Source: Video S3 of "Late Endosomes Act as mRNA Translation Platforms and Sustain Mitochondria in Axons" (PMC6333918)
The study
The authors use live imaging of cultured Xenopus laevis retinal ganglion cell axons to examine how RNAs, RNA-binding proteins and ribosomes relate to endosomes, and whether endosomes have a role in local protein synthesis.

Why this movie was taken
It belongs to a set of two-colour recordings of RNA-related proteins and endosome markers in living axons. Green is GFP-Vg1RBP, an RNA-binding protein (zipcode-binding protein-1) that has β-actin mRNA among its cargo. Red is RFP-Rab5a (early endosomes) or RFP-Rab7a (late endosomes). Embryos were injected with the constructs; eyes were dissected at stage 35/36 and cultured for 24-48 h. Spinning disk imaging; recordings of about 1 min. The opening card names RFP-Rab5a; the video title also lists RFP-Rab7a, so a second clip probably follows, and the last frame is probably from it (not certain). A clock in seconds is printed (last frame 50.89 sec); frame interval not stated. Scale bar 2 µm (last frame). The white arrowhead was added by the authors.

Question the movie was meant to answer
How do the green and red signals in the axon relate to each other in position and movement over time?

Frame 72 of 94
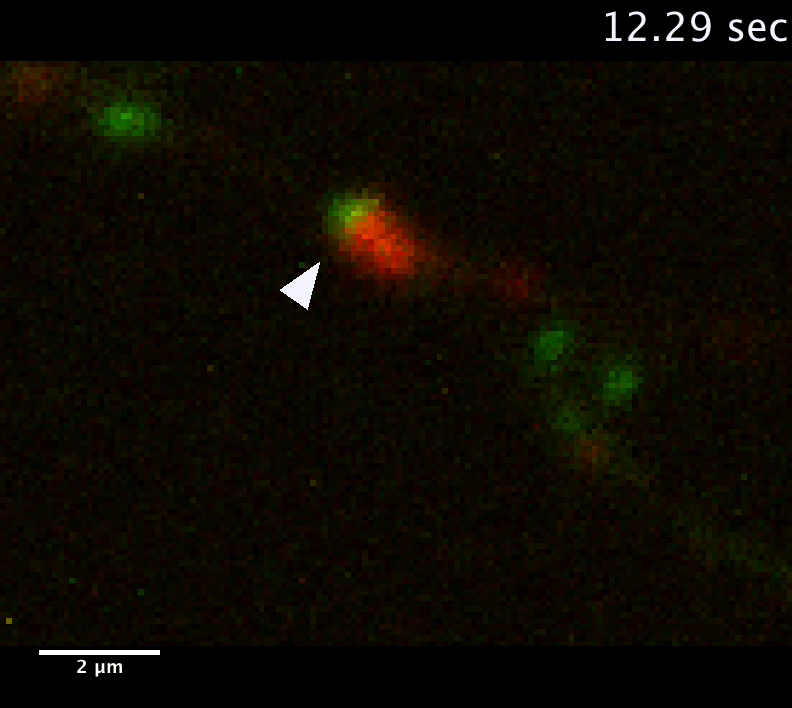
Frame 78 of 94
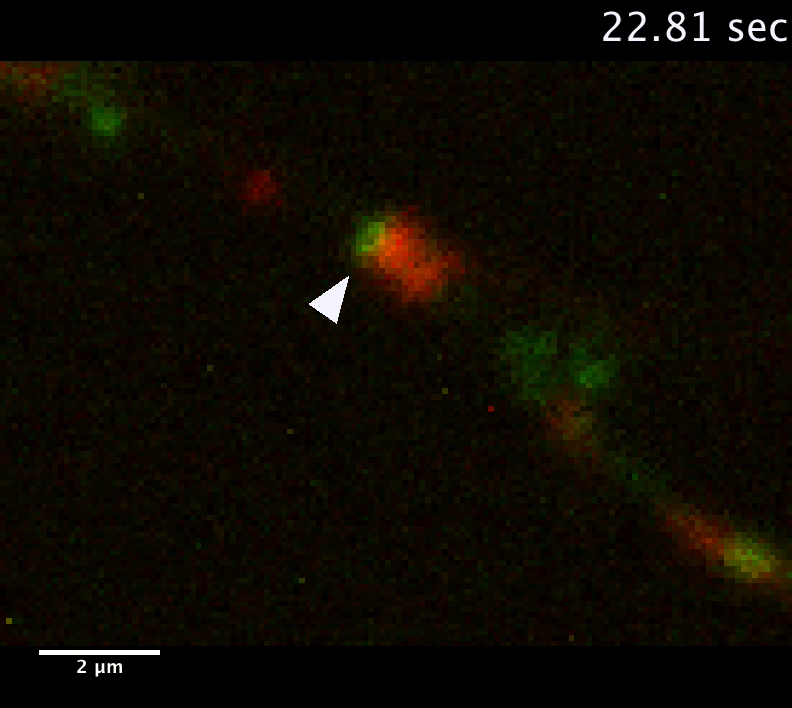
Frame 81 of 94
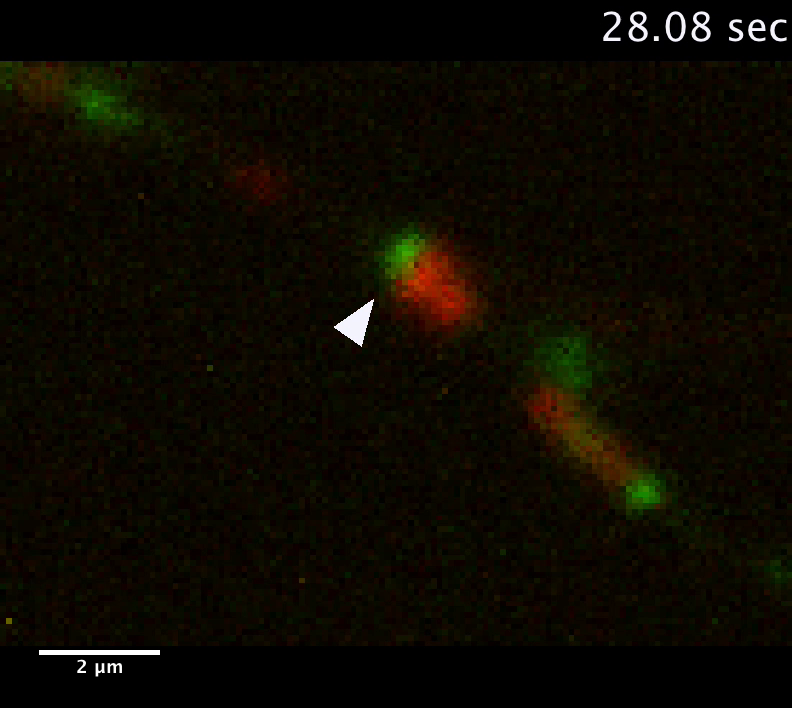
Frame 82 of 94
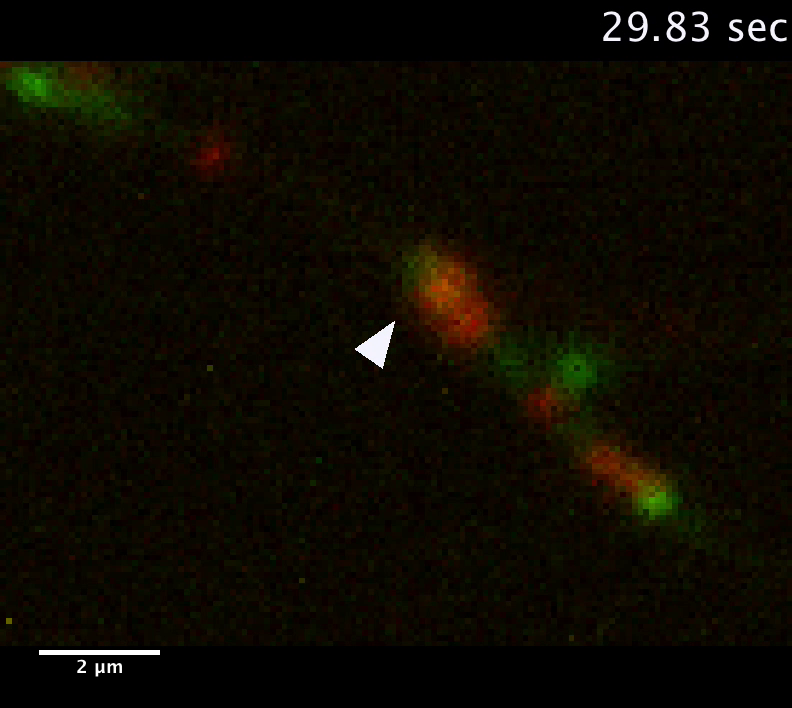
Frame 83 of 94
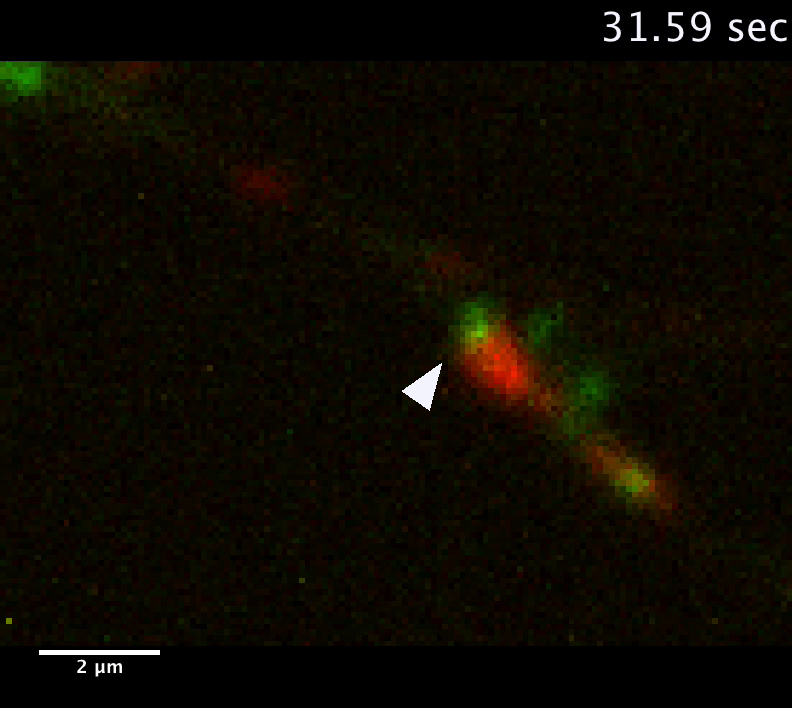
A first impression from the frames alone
The docked granule keeps to one pole of the late endosome through runs, reversals and a stall. Seen: from 10.53 to 50.89 s the granule stays on the same end of the endosome. It trails when the pair advances and leads when the pair backs up. It does not swing to the rear after a reversal, as a freely sliding or dragged particle might. Inference: a localised docking patch, such as a lipid or adaptor domain, on late endosomes. A shaft too narrow for the granule to swap ends is the main alternative, although small endosomes apparently pass here and the Rab5a pair did change order.

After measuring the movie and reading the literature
RNA granule keeps one end of an endosome
In one axon, one granule of the RNA-binding protein Vg1RBP stayed on the same end of a moving late endosome for 40 seconds through one reversal, but a second granule held another place on that endosome and granules elsewhere in the paper's movies change ends, so one special docking patch is not supported.

What could not be tested comes first: there is no inert particle, no tether depletion, no marker of a lipid or adaptor domain, and no measured shaft width. Cause is therefore open.

The observation holds for one pair. After contact at 10.53 s, the arrow-marked Vg1RBP granule lies on the same side of the Rab7a endosome in 24 of 24 frames, 0.76 ± 0.13 µm from the red centroid. That search was limited to one side, but the unrestricted peaks and green-channel images agree. The pair runs forward, backs up about 1.05 µm over frames 86-90, then stalls. Earlier back-steps are single frames, so there is one real reversal. The granule is seen alone before contact, and the endosome then gives only dim green haze, so bleed-through is not the cause.

A single docking patch is not supported. At frame 84 a second green spot reaches the other end of the same endosome with a small red vesicle, shifts inward, and from frame 86 to 93 stays 0.12-0.30 µm on the other side of centre through the same reversal. It may sit on a vesicle that joined the endosome; this is unresolved.

The sister movie mmc1 gives a partial repeat and a counter-case. A Rab7a endosome carries RNA at both poles, the right-hand one for about 65 s, though without a comparable reversal. That granule first passed along the endosome's flank from left to right. A larger particle passed the other way. Passing is thus possible in that axon, but the shaft here may be narrower.

I first read this as a granule staying where it first touches. My own counts go against that: of five arrivals, one keeps its contact end, one keeps its half but moves inward, and three change side. I have dropped it. Persistence is also unremarkable: the Rab5a pair held order for about 45 s and then changed it, so no change in 40 s is expected.

The plain account is a persistent association in which a settled granule holds its place for tens of seconds, with occasional changes of end and no unique address. All four settled spots I measured held for at least 12 s; only two, on one endosome, were seen through a reversal. Annexin A11 tethering is a known way for granules to bind lysosomes, but was not tested here.

The source paper already plots the behaviour in the Figure 2E kymograph, while its text describes only joining and static or oscillatory motion. Fungal hitchhiking work has scored leading and trailing order. Little is left as new.

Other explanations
1. One localised docking patch (first reader's reading), about 9%. For: 24 of 24 frames on one side. Against: second spot held elsewhere on the same endosome; RNA at both poles of an mmc1 endosome. Several patches, or a patch specific to this granule, are not excluded. Direct test (patch marker) not available.
2. Confinement in a narrow shaft as sole cause, about 13%. For: granule stays on the axon axis. Against: 2 particles pass a Rab7a endosome in mmc1, one along its flank within about 3.5 s (-1.24, -0.67, -0.53, +0.07, +0.74 µm, frames 288-292) and a larger one from +1.77 to -1.60 µm (frames 339-342). Those are in another axon; local shaft width was not measured, so this rival stays open for the marked pair.
3. Imaging artefact (channel shift, bleed-through, sequential exposure), about 3%. Against: 0.76 µm exceeds the motion-linked change of about 0.16 µm; opposite offsets of the two spots exclude a fixed channel shift.
4. The granule walks alongside with its own motor, about 5%. For: single-frame steps differ by up to about 0.35 µm. Against: large steps agree, such as 1.27 and 1.23 µm.
Statistical null (pooled with the leading explanation): one change of order in about 48 s of the Rab5a pair makes no change in 40 s unsurprising.

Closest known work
Nearest: PMC6333918 (opened). Same pair, same behaviour plotted in Figure 2E. Left over: the frame count, the second spot's separate position, and the mmc1 change of ends, none of them a new principle.
PMC9882315 (opened at keyword passages): Woronin bodies in Aspergillus show no obvious bias to lead or trail the peroxisome; a kymograph legend has PxdA switching from leading to following. Same: order in a moving pair. Differs: fungus, organelle cargo; I did not check whether that switch happens at a reversal.
PMC6890474 (opened at keyword passages): annexin A11 tethers RNA granules to lysosomes. Differs: no position on the organelle found in the passages returned.
PMC11928461 (opened at keyword passages): annexin A11 condensates couple to membrane lipid phase. Differs: not position on a moving endosome.
PMC11156585 and PMC12852828 (not opened; abstracts only): RNA transport on lysosome-related vesicles; review.

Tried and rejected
- Contact memory (my first reading): 3 of 5 arrivals change side, so dropped.
- Drag lag: the motion-linked offset has the wrong sign.
- Fixed channel shift: rejected by opposite offsets of the two spots.
- Endosome rotation from fitted tilt: 33-56 degrees, too noisy and affected by neighbours; rotation not measured.
- A check searched only one side for the marked granule; checked against a check and the green-channel images.
- mmc2, mmc4, mmc5 not suited to measuring poles. mmc1 frames 345-368: left side confounded by a second particle. In mmc1 frames 327-333 the left peak stretches to about -1.1 to -1.2 µm and returns, so even settled spots are not rigid.
- Searches on rotation and axon calibre gave no direct precedent.

